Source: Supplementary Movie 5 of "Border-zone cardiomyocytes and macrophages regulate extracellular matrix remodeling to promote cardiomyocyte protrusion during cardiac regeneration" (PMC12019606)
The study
The authors injure adult zebrafish ventricles with a liquid-nitrogen-cooled probe (cryoinjury) and study how heart muscle cells (cardiomyocytes) at the wound border behave, and what other cells there do.

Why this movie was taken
To film cardiomyocytes and macrophages together in living tissue. It shows a cultured ventricular slice from a Tg(mpeg1:EGFP); Tg(myl7:mKATE-CAAX) fish, 10 days after cryoinjury. mpeg1:EGFP marks macrophages (apparently cyan); myl7:mKATE-CAAX marks cardiomyocyte membrane (apparently magenta); the colours are inferred from the cell shapes and layout. Panels, left to right: merge, cyan alone, magenta alone. The 22 frames run from 00:00 to 05:15 on the printed clock (read as h:min), about 15 min apart. Scale bar length is not stated for the movie. Yellow arrows in the right panel are not explained in the movie's description. The wound and its border are not labelled.

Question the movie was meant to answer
How are macrophages and cardiomyocytes, and the signal of each marker, arranged relative to one another over several hours, and does this change?

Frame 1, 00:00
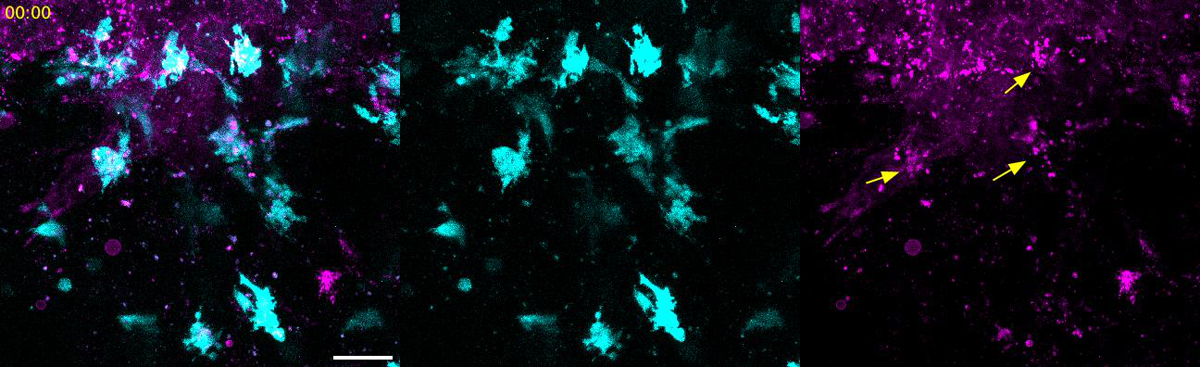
This ventricular slice pairs cardiomyocytes, outlined by membrane-targeted mKATE-CAAX, with macrophages expressing mpeg1:EGFP. In zebrafish, cryoinjury kills a patch of myocardium; macrophages clear debris and help remodel scar, while surviving border cardiomyocytes dedifferentiate, proliferate and extend into the damaged tissue. By day 10 that replacement is normally under way, and the movie asks how the two cell types, and their markers, are arranged as it proceeds.

At the start, cardiomyocyte membrane forms a continuous sheet that narrows into a tapering extension with thin, finger-like ends, reaching into tissue almost devoid of cardiomyocyte signal. That tissue is probably the wound, making this its border, though neither is labelled. Macrophages lie over the sheet's edge, along the extension and in the sparse region; their rounded, branched and elongated bodies suggest cells in different states of motility or tissue probing.

mKATE also appears as bright puncta, and the arrowed clusters coincide with macrophages. The macrophages may hold engulfed cardiomyocyte membrane, but contact, overlap in depth or autofluorescence could look the same. At least one bright mKATE cluster in the sparse region has no matching macrophage, so not all such material is macrophage-associated. A single frame cannot show engulfment or advance; whether puncta travel with macrophages will be informative.

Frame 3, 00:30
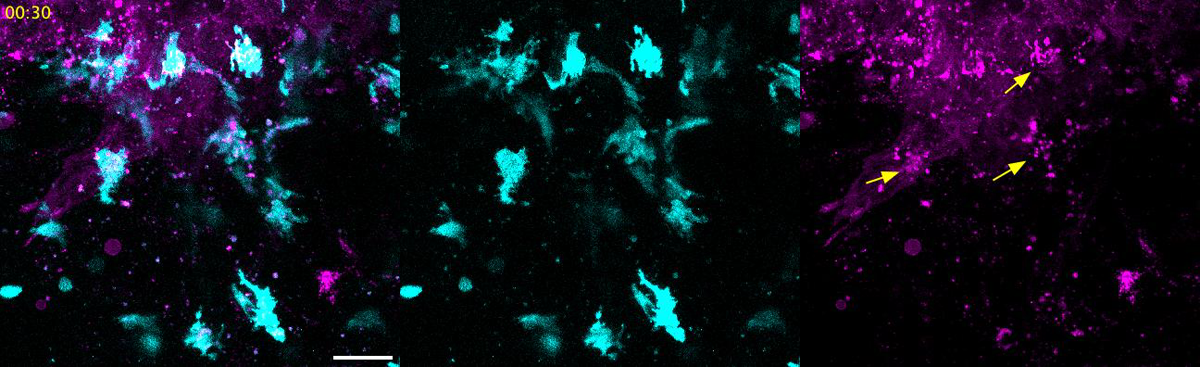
The macrophages are reshaping over minutes while the cardiomyocyte front holds still. The macrophage beside the cardiomyocyte extension pulls in the process it held toward the sheet. At its opposite end, a thin, knobbed protrusion thickens into a broad lobe pointing into the sparse region, yet the cell body barely moves. This is probably actin-driven probing, or the first step of repolarising before migration. A neighbour at the sheet's edge also extends a foot-like process. A compact, bright macrophage has appeared in the sparse region and stays, having crawled in or risen from another depth. Near the opposite edge, an elongated macrophage loses its bright lobe but leaves a faint body in place, so it has retracted or left focus rather than departed. Most others keep their positions.

The cardiomyocyte extension keeps its outline and fingertips. Its membrane looks somewhat brighter, but so does the sheet, so a slight focus shift is likelier than growth. The arrowed mKATE clusters remain with their macrophages, but because those cells have hardly travelled, this does not yet separate uptake from overlap.

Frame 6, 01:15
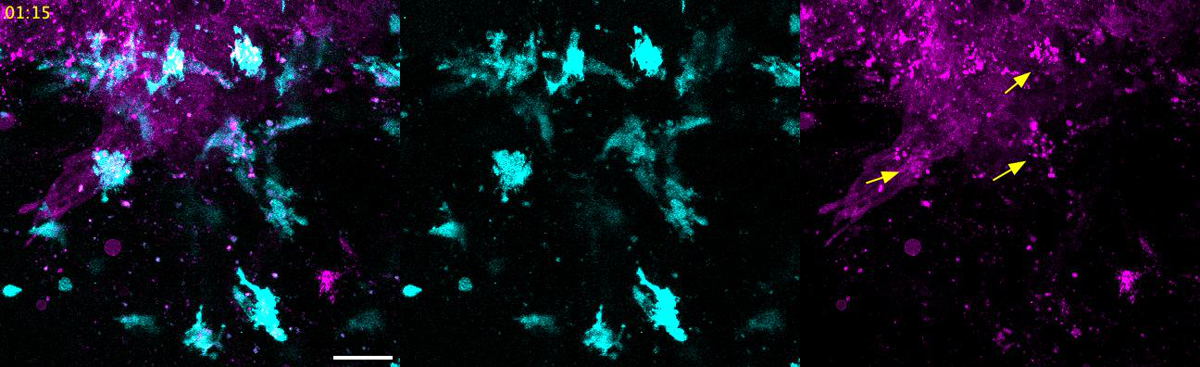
The macrophages keep probing in place, and the cell beside the cardiomyocyte extension now tests both sides in turn. It withdraws its broad lobe from the sparse region by 01:00 while pushing a short process back toward the sheet. By 01:15 that process is gone too, leaving a ragged, rounded body with one thin, knob-tipped protrusion pointing away. The earlier lobe was therefore not a step into migration; this is more likely repeated actin-driven extension and retraction, as in tissue surveillance. A slender macrophage process over the sheet shortens, while the neighbour at the sheet's edge keeps its foot-like arm. A faint macrophage in the sparse region disappears by 01:15, having moved away or out of focus.

Around that edge macrophage, the arrowed mKATE puncta rearrange into a tighter rosette. Vesicles shifting inside the cell could do this, but so could debris pushed from outside. The cardiomyocyte fingertips and the isolated mKATE cluster hold position, so no advance is detectable.

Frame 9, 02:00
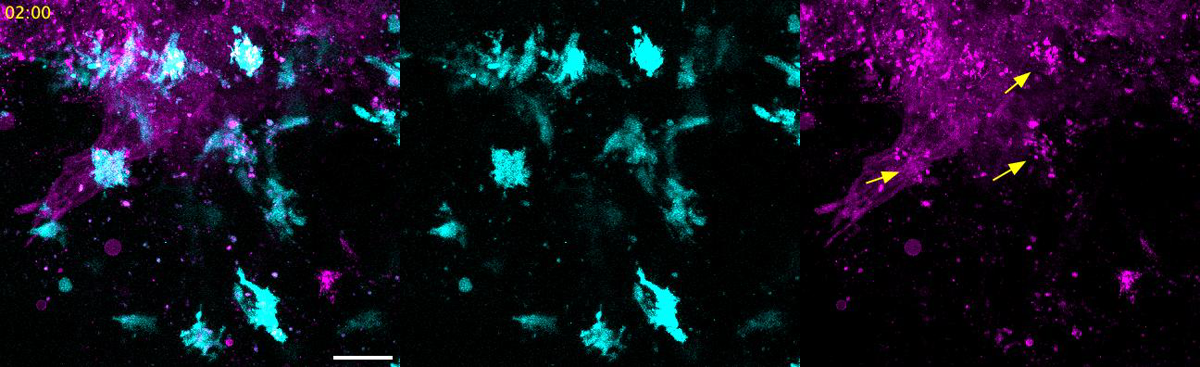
Most macrophages stay at their posts while a few come and go quickly. The cell beside the cardiomyocyte extension keeps its place but remodels its surface: its knob-tipped protrusion shrinks to a nub by 02:00 as blunt lobes reshape the body into a squarer outline. This fits continued local probing by actin-driven extension and retraction rather than commitment to migrate.

Elsewhere, a compact, bright macrophage in the sparse region, probably the one noted at 00:30, persists to 01:30 and is almost gone at 01:45. A bright, elongated macrophage lights up between 01:45 and 02:00 near the sheet's margin, over the faint body left there since the first frames. It regains nearly the same place and outline as the lobe lost after 00:00, so the same cell has probably extended again or come back into focus; a newcomer or a switch in mpeg1 expression is less likely.

The arrowed mKATE puncta shift slightly but remain with their macrophages, still not separating uptake from overlap. The cardiomyocyte fingertips show no clear advance.

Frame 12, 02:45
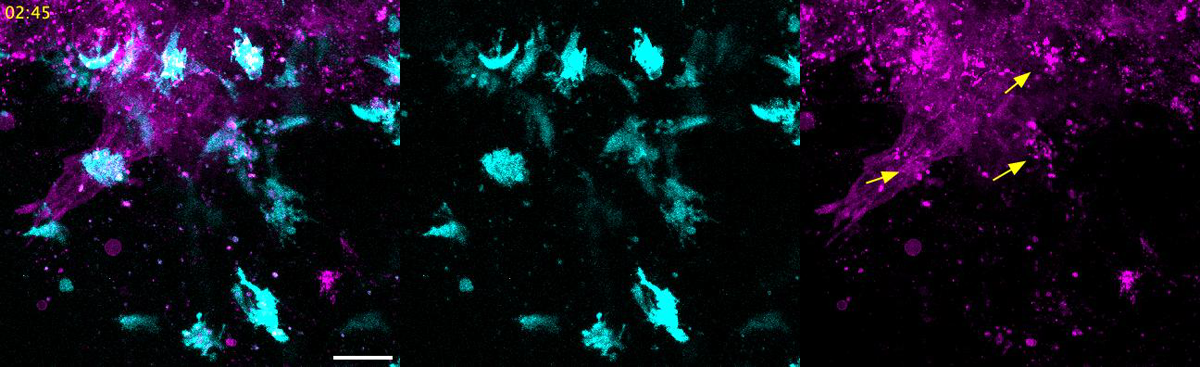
A macrophage within the cluster over the cardiomyocyte sheet spreads into a striking crescent. A small bright patch at 02:00 becomes a compact body by 02:15, a bowl by 02:30 and a wide crescent with drawn-out tips by 02:45. Its centre hardly moves, so this is shape change more than travel. The cell is probably extending a broad actin-rich lamella, or flattening against a neighbour. A phagocytic cup would also be concave, but no mKATE-labelled target clearly sits in the hollow. The brightening may partly reflect the cell rising into focus.

The macrophage beside the cardiomyocyte extension briefly lengthens its thin protrusion, loses it by 02:30, then widens across the extension and shifts toward its outer side, its first displacement. As its opposite edge draws back, it leaves uncovered a bright mKATE punctum that had lain under that edge; the punctum stays where it was. At least this piece of labelled material was therefore not carried along by the cell.

Puncta around the sheet-edge macrophage rearrange again but stay with that cell, so uptake remains unproven. The cardiomyocyte fingertips and isolated mKATE cluster stay put.

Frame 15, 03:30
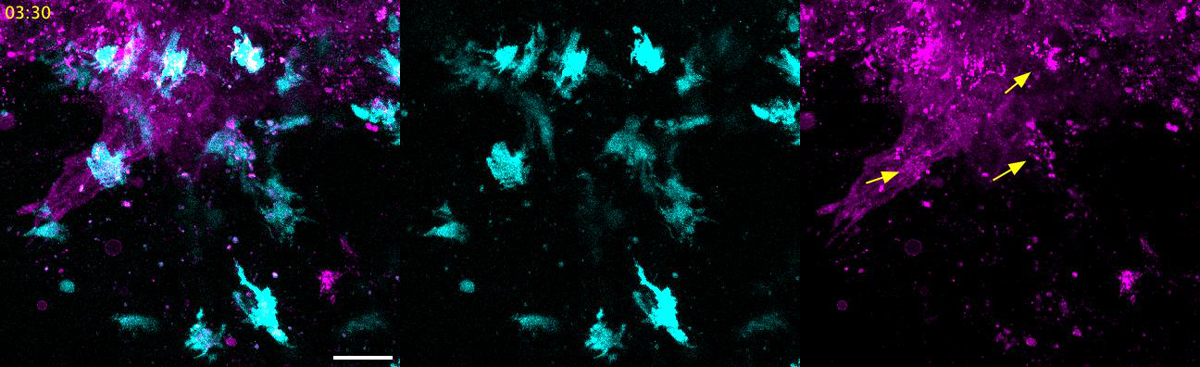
A compact, bright mKATE-labelled body, apparently two lobes pressed together, appears at 03:00 beside the macrophage at the sheet's margin and then stays still to 03:30. It arrives within one 15-minute interval and carries no mpeg1 signal, so it may be cardiomyocyte debris that drifted in, was pushed there or was let go by that macrophage; its arrival was not filmed.

Macrophages elsewhere mainly pull in extensions. The crescent-shaped macrophage over the cardiomyocyte sheet folds into a tilted, elongated body by 03:00 and a compact one by 03:15, keeping thin filaments on one side at 03:30. Its broad lamella was therefore transient. The filaments may be retraction fibres left where membrane was anchored; no mKATE-labelled target suggests a closing phagocytic cup. The elongated macrophage in the sparse region draws in its side arm. The macrophage beside the cardiomyocyte extension instead develops two blunt lobes facing the sheet and stays close to its post.

The upper arrowed mKATE cluster tightens within the outline of its macrophage, compatible with vesicles gathering inside but not proof of uptake. The cardiomyocyte fingertips show no advance, and the thinnest one grows fainter, through thinning or a change in focus.

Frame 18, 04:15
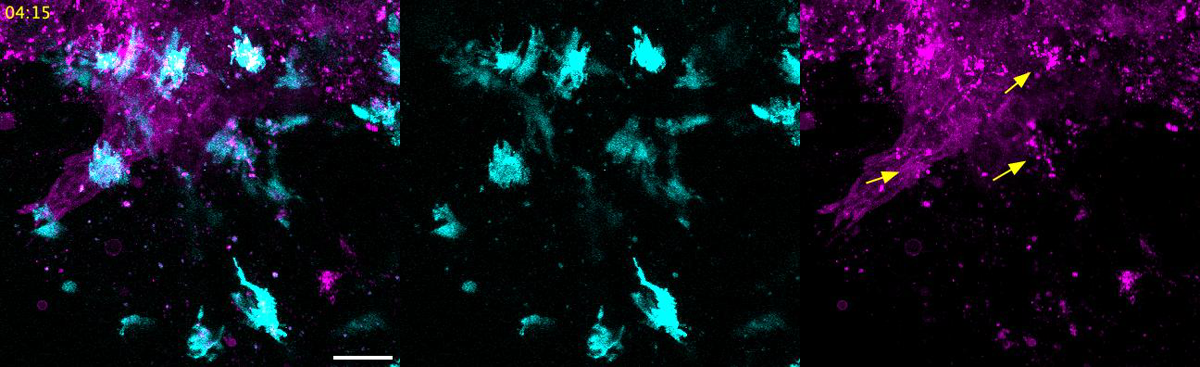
In the sparse region, a macrophage lobe vanishes and leaves mKATE-labelled material behind. It is the farther lobe of the branched macrophage next to the sheet-edge cell, or a second macrophage touching it. Its scattered mKATE puncta gather into one compact mass by 03:45 while mpeg1:EGFP still fills it. The lobe draws together by 04:00, then loses nearly all EGFP within the next 15 minutes, except for a small remnant. The mKATE mass stays in place. Puncta that regroup inside the outline suggest that the cell carried or handled them. The nearer part does not swell as the lobe goes, so simple retraction into it is less likely than a cell dying and leaking EGFP, or one crawling out of the imaged depth after dropping its load.

The macrophage at the cardiomyocyte fingertips enlarges the arm it already had over them, curling it into a hook by 04:00 and a C shape with about twice its usual area by 04:15. This is probably stronger probing of the cardiomyocyte surface; no membrane is seen to be taken up.

The macrophage beside the extension replaces its two lobes with spikes facing the sheet, still present at 04:15. The fingertips show no clear advance.

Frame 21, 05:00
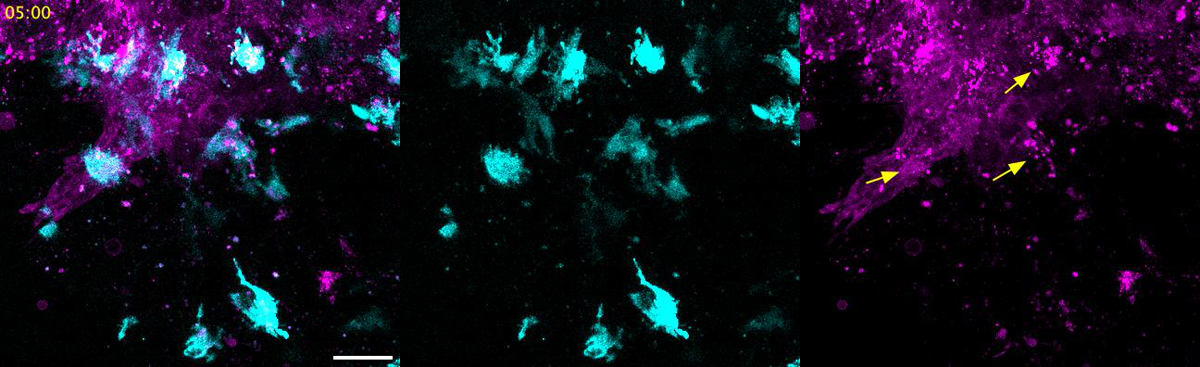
Macrophages at the cardiomyocyte extension mostly withdraw their probes while one over the sheet builds a new one. The macrophage at the fingertips shrinks its hook from 04:30, so that by 05:00 a small patch over the cardiomyocyte ends and a compact body remain. The patch is back near its earlier size: the enlarged contact was brief, but the overlap with the fingertips persists. Its body is also smaller, from retraction or partial loss of focus. The macrophage beside the extension loses its spikes, is rounder by 04:45, then slants into a ragged oval at the same post. Over the sheet, the macrophage that earlier formed the crescent thickens fine, beaded filaments into an antler-like process by 05:00. This growth suggests active, probably actin-driven, extension rather than passive retraction fibres, at least now.

In the sparse region, the last EGFP of the vanished lobe fades, yet the mKATE mass stays where the lobe had gathered it. It now looks like material left behind, though a dim or out-of-focus macrophage could still hold it. The lower arrowed puncta shift from a string into a looser ring but stay with the sheet-edge macrophage. The cardiomyocyte fingertips show no advance, and the thinnest is now barely visible.

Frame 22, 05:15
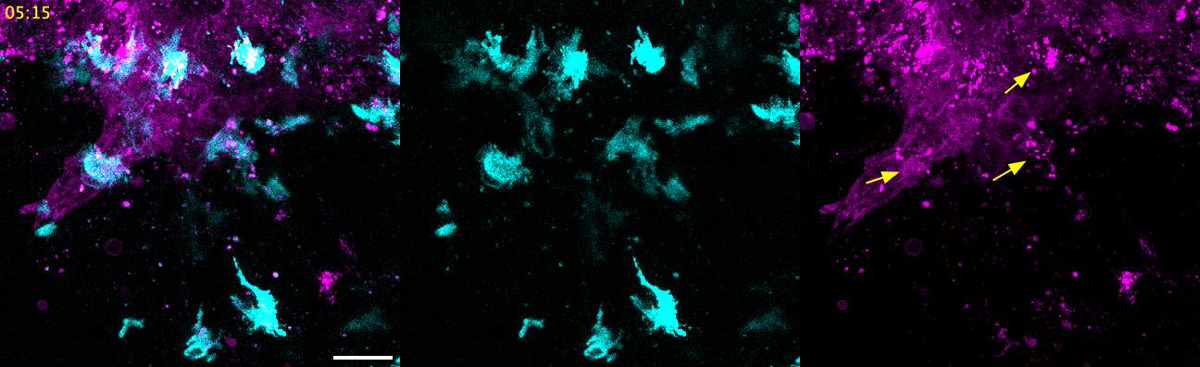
Macrophages keep remodelling to the last frame. Over the cardiomyocyte sheet, the one with the antler-like process now fills it: the fine branches become a thick arm with a knobbed, looped end, while the compact body thins at its base. Cytoplasm has probably flowed into the protrusion, supporting active extension, perhaps an early step in moving that way. The macrophage beside the cardiomyocyte extension changes from an oval to a notched bean, hollow toward the sheet, with a faint rim along its outer edge that may be a thin lamella. The hollow holds no clear mKATE-labelled target, so probing is likelier than engulfment.

No cardiomyocyte fingertip has advanced clearly in just over five hours. The stouter ones end about where they began, while the thinnest has faded from view, by retracting or leaving focus. Slow growth or slice culture could explain the stillness. The upper and lower arrowed puncta remain with largely stationary macrophages. Beside the extension, the macrophage has shifted about a quarter of its width outward, leaving a fixed punctum behind. The isolated mKATE cluster still lacks a macrophage. The movie thus shows lasting proximity and changing contacts, but does not settle uptake.

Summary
In this slice, macrophages patrol largely in place around cardiomyocytes whose front barely moves. From 00:00 to 05:15, the cardiomyocyte sheet keeps a tapering extension into cardiomyocyte-poor tissue, probably the wound. No fingertip advances clearly, and the thinnest fades from view. In regenerating zebrafish hearts, border cardiomyocytes invade damaged tissue while macrophages clear debris and remodel matrix; this movie does not directly show either outcome.

Macrophages change shape within 15-minute intervals, probably by actin-driven extension and retraction. One beside the extension sends out and withdraws lobes and spikes throughout, and shifts outward by only about a quarter of its width. Another over the sheet spreads into a crescent by 02:45, compacts by 03:15 and builds an arm at 05:00–05:15. The fingertip macrophage overlaps the cardiomyocyte ends throughout and enlarges that contact around 04:15. In the sparse region, a macrophage lobe gathers its mKATE puncta by 03:45 and loses its EGFP by 04:15, leaving the mKATE mass behind. A separate mKATE body without macrophage signal appears at 03:00 and stays.

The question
The movie answers partly. Macrophages lie over the cardiomyocyte sheet, along its extension, at its fingertips and in the sparse region, and most of these positions persist. Macrophage shapes and local contacts change (02:45, 04:15, 05:15), while the cardiomyocyte outline hardly does. mKATE puncta coincide with macrophages at the arrows, but they do not all behave alike: the upper and lower groups regroup while staying with their cells, whereas at least one bright punctum beside the extension stays put as its macrophage moves off. The isolated cluster and the body that appears at 03:00 have no matching macrophage signal, so the markers associate only in places. Some small scattered puncta give signal in both channels, so autofluorescence or bleed-through may affect part of this material. The frames cannot separate engulfed membrane from overlap in depth. The extension's signal roughly doubles by 02:30, but the sheet brightens alike and the isolated cluster dims, so a focus change is likelier than growth.

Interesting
First, a macrophage lobe gathers mKATE puncta into one mass and then loses its EGFP within 15 minutes, leaving the mass in place. It may be a macrophage that died after taking up cardiomyocyte membrane, or one that dropped its load and left the imaged depth. Confidence is high for the sequence, moderate for material carried by the cell and low for death. A viability dye, a lysosomal dye and deeper volumes would distinguish these.

Second, a macrophage stays at the cardiomyocyte fingertips, overlapping them throughout and briefly enlarging its hook. It could sense the cells, loosen matrix ahead of them or simply be held there. Confidence is high for proximity, moderate for contact and low for function. Volumetric imaging and local macrophage ablation, followed by measurement of protrusion, could test this.

Third, some mKATE material persists without a macrophage: the isolated cluster for over five hours, and the body beside the margin macrophage from 03:00. These may be debris lacking "eat-me" signals, cardiomyocyte fragments or material autofluorescent only in the mKATE channel. Confidence is high for persistence, low for identity. Annexin V labelling, spectral imaging and hearts lacking mKATE would help distinguish these possibilities.

